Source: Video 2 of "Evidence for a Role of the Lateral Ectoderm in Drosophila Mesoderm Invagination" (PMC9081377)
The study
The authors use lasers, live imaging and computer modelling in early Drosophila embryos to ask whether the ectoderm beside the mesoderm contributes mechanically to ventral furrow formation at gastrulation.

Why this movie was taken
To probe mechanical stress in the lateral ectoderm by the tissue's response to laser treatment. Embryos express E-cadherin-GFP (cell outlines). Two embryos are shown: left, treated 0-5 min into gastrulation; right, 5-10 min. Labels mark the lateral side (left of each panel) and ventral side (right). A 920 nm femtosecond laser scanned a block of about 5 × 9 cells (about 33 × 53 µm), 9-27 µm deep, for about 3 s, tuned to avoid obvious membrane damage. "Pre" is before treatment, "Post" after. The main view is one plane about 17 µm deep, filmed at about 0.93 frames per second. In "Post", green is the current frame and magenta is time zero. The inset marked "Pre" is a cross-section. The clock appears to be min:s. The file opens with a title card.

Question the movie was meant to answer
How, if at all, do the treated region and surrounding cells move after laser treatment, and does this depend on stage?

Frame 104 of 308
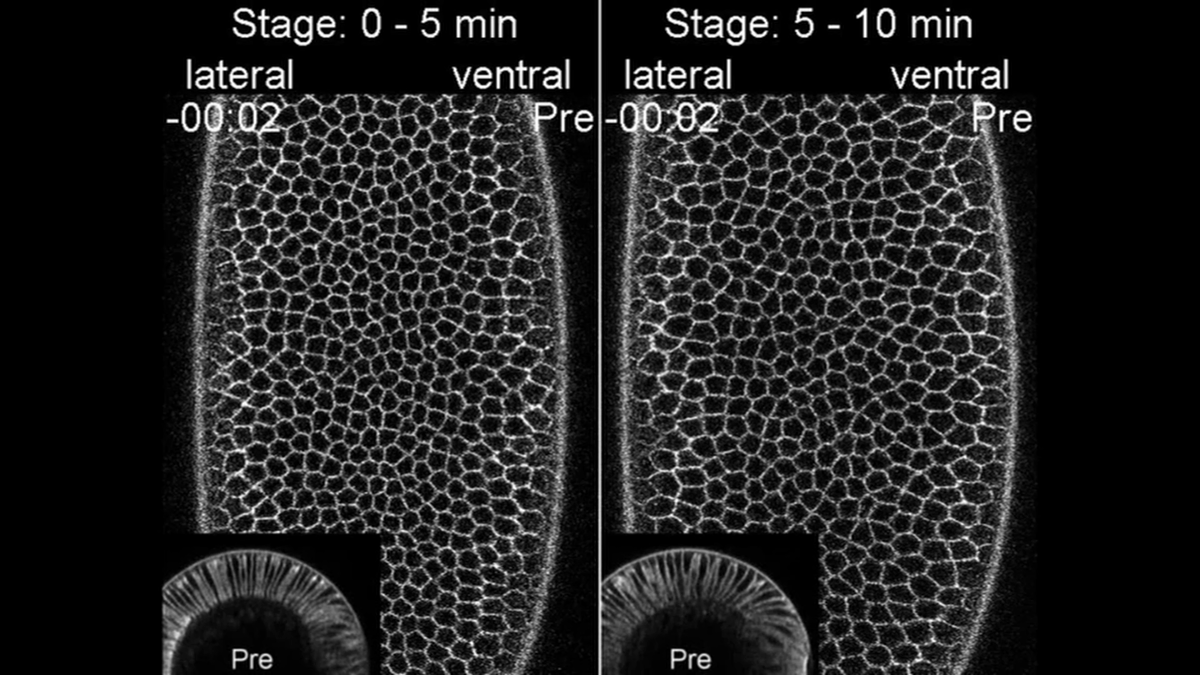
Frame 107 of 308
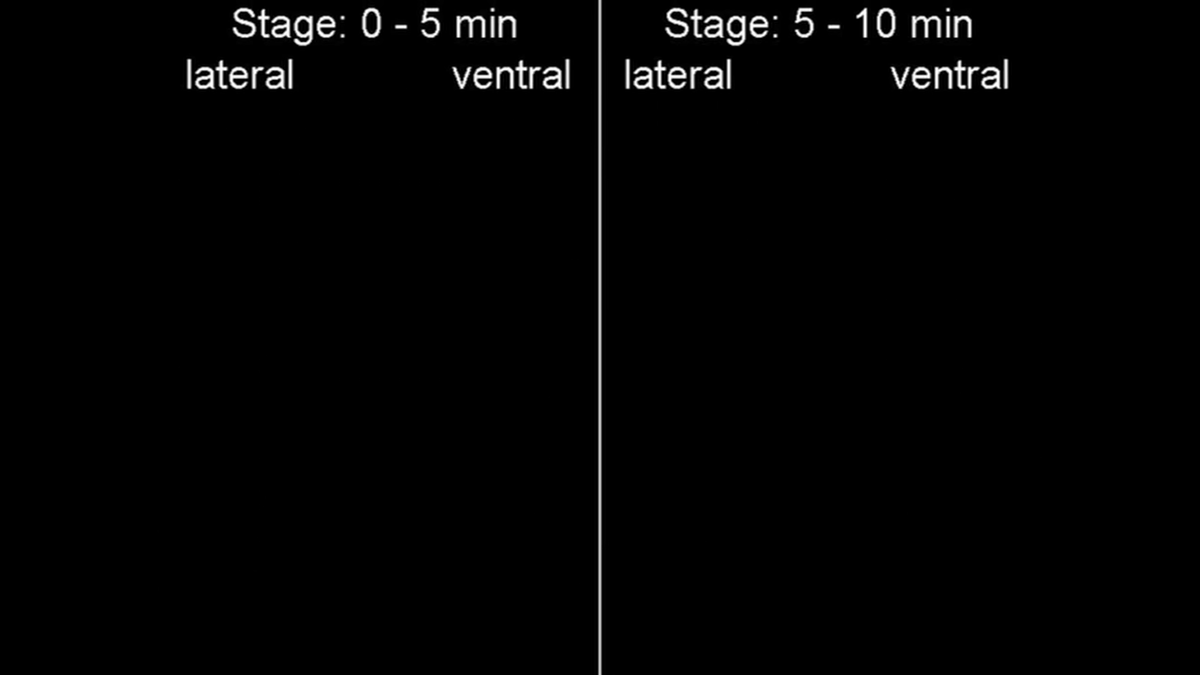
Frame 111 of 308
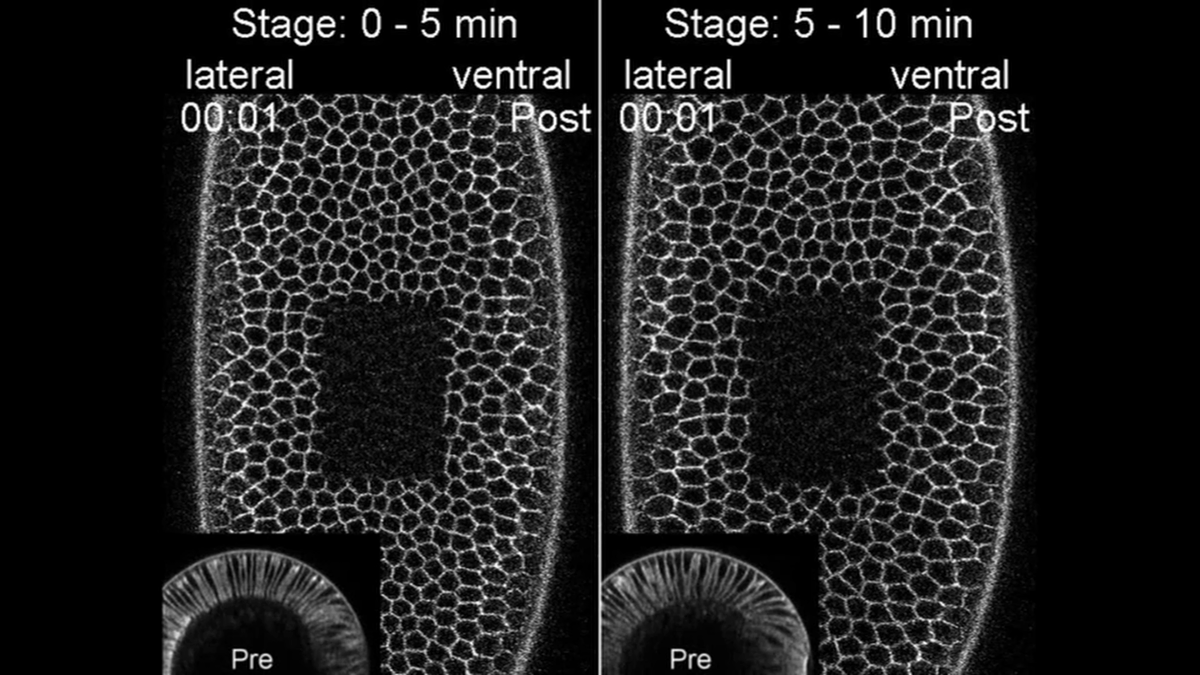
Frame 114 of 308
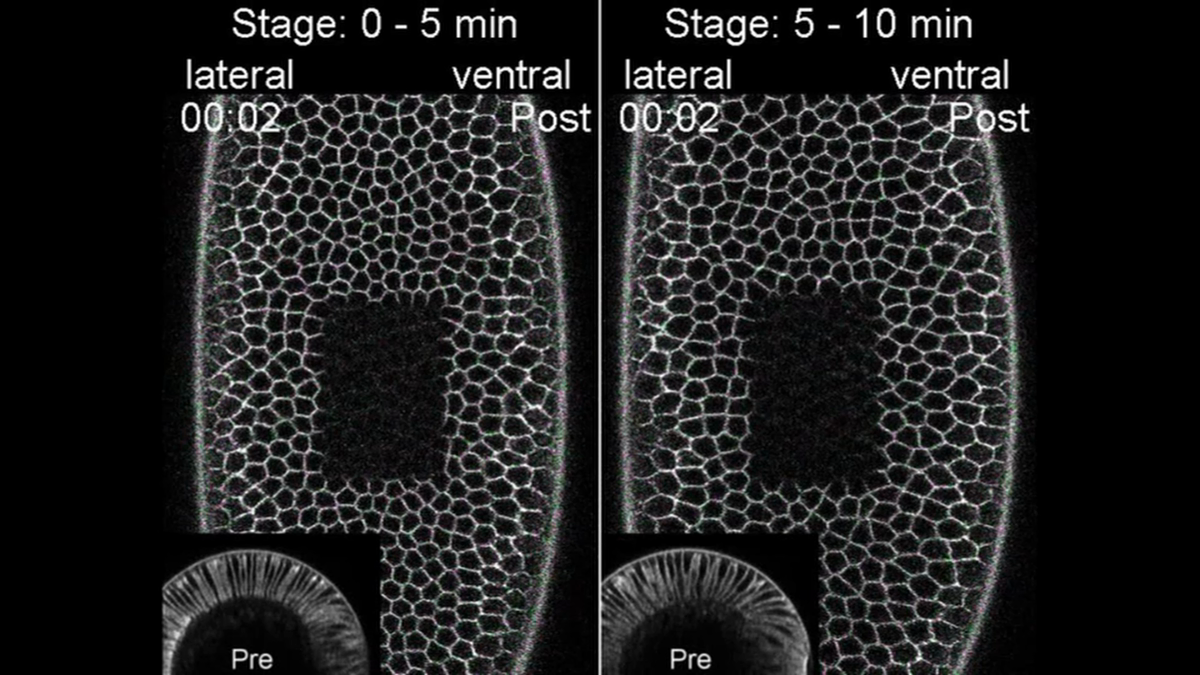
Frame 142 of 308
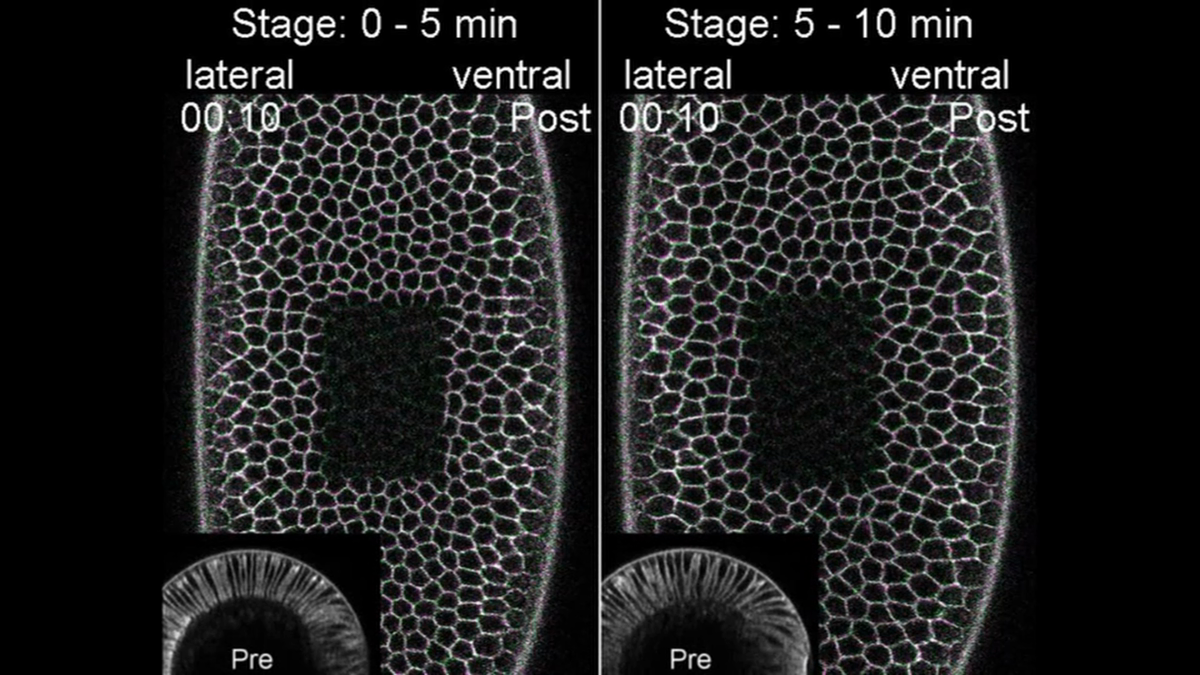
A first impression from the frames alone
Mid-depth ectoderm closes inward during the scan and keeps creeping, the opposite of apical recoil. Between the last Pre image and the first Post image the neighbours step toward the block on every side. The lateral side and both ends then creep in to about 0.7-1 µm over a minute. Cuts through the apical actomyosin of lateral cells are reported to recoil outward, so this epithelium may be tense at its surface and squeezed along its shafts. The step comes too early for wound contraction, and convergence from opposite sides rules out simple drift. The depth layering is inference: only one depth was treated, and the two laser methods differ.

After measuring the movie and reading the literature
Laser-weakened fly tissue narrows, as the paper reports
In the one older fly embryo shown, tissue moves from all four sides toward a laser-weakened block, half of the side-to-side narrowing happening during the shot; this fits the compression the authors report, but the idea of a tense surface above squeezed cell shafts was not tested.

What could not be tested comes first: there is no bleach-only control, no myosin marker and no second depth in these movies, so cause and depth layering stay inferred.

The observed movement is real. In the one older embryo, 4 of 4 sides step toward the treated block between the last image before the scan and the first after it, by 0.16 to 0.37 µm. The block narrows by 0.68 µm, far outside changes seen over similar gaps beforehand. The lateral side then moves another 0.87 µm and the ends about 0.5-0.6 µm in a minute; the ventral side ends near its post-scan position. About half the total narrowing occurs during the scan. Focus change and bleached edges do not explain it.

Several measurements limit the reading. The head-tail shortening is not specific to the block: 4 of 4 untreated side columns shorten just as much during the scan, and by a similar amount over the minute. In line with the block it had begun before the laser. Lateral-side motion barely fades with distance. Only the side-to-side narrowing is clearly stronger at the block and reverses the earlier trend, so only that is good evidence for released compression.

The one younger embryo shows no width step, but its block opens lengthwise by 0.35-0.47 µm, while 4 of 4 side columns hardly change. This argues against simple shrinkage by the laser and hints at early head-tail tension, from a single shot. Movie 1, dividing ectoderm at another stage, also steps inward, 1 of 1.

The paper already reports the main result. Its Fig 5 shows narrowing across embryos at 5-10 minutes and not in control regions, an overlay shows the ends moving, and Supplementary Fig 2 fits the decay. The authors name it 'phenomenological compression' and leave active responses open. Their plots start after the scan and cover width only, so the step and the head-tail behaviour are unplotted. A published simulation predicts head-tail compression beside the mesoderm, which agrees in sign with the older embryo.

The tense-surface, squeezed-shaft idea rests on apical cuts in another study that differ in structure, depth and method. This movie holds no depth comparison.

Verdict: observation confirmed, side-to-side compression plausible and already published, compression on both axes not shown, depth layering untested. The small remaining lead, lengthwise opening early on, needs length measured from before the scan in the authors' other embryos.

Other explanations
1. Direct laser effect (contraction of treated cells or change in their height). For: no bleach-only control; intensity fine-tuned. Against: the younger embryo has no width step and opens lengthwise (1 of 1). About 25%.
2. Active wound-like contraction. For: the authors cannot exclude active behaviour. Against: the step is complete in the first frame after a ~3 s scan; wound actomyosin usually assembles more slowly (established knowledge). About 5% for the step, 30% as contributor to the creep.
3. Ongoing or whole-region tissue movement. For: head-tail shortening before the laser, and equal shortening in untreated side columns. Against: those side columns did not shorten consistently before the scan, and the width was widening. Under 5% for the width step; likely a large part of the 60 s head-tail creep.
4. Focus shift or drift. Against: opposite sides converge; outline steady to 0.06 µm. Under 2%.
5. Bias from bleached edges. Against: simulated bleaching gives at most 0.01 µm. Under 1%.

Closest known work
PMC9081377 (source, opened): nearest. Same movie, same narrowing, same compression reading. Left as new: only the size of the step during the scan and the head-tail measurements, from one embryo per stage.
PMC4846315 (opened): apical actomyosin of lateral cells recoils fast at stage 6, not before gastrulation; different structure, depth and cut; no mid-depth test.
PMC9187723 (opened): simulation predicts head-tail compression at lateral positions beyond the mesoderm; agrees in sign with the older embryo's regional shortening, but is a model.
PMC8896829 (opened): same group proposes compression from ectoderm shortening.
PMC12527948 (search result only): compression at the head-trunk boundary, another place.

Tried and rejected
Focus shift and drift; bleached-edge bias by simulation; uniform laser shrinkage (younger embryo). Rejected from my own first version: that the older embryo's head-tail closure is a local response of the block, and 'compression on both axes'. Movie 1 tracking after ~15 s discarded. First script failed.

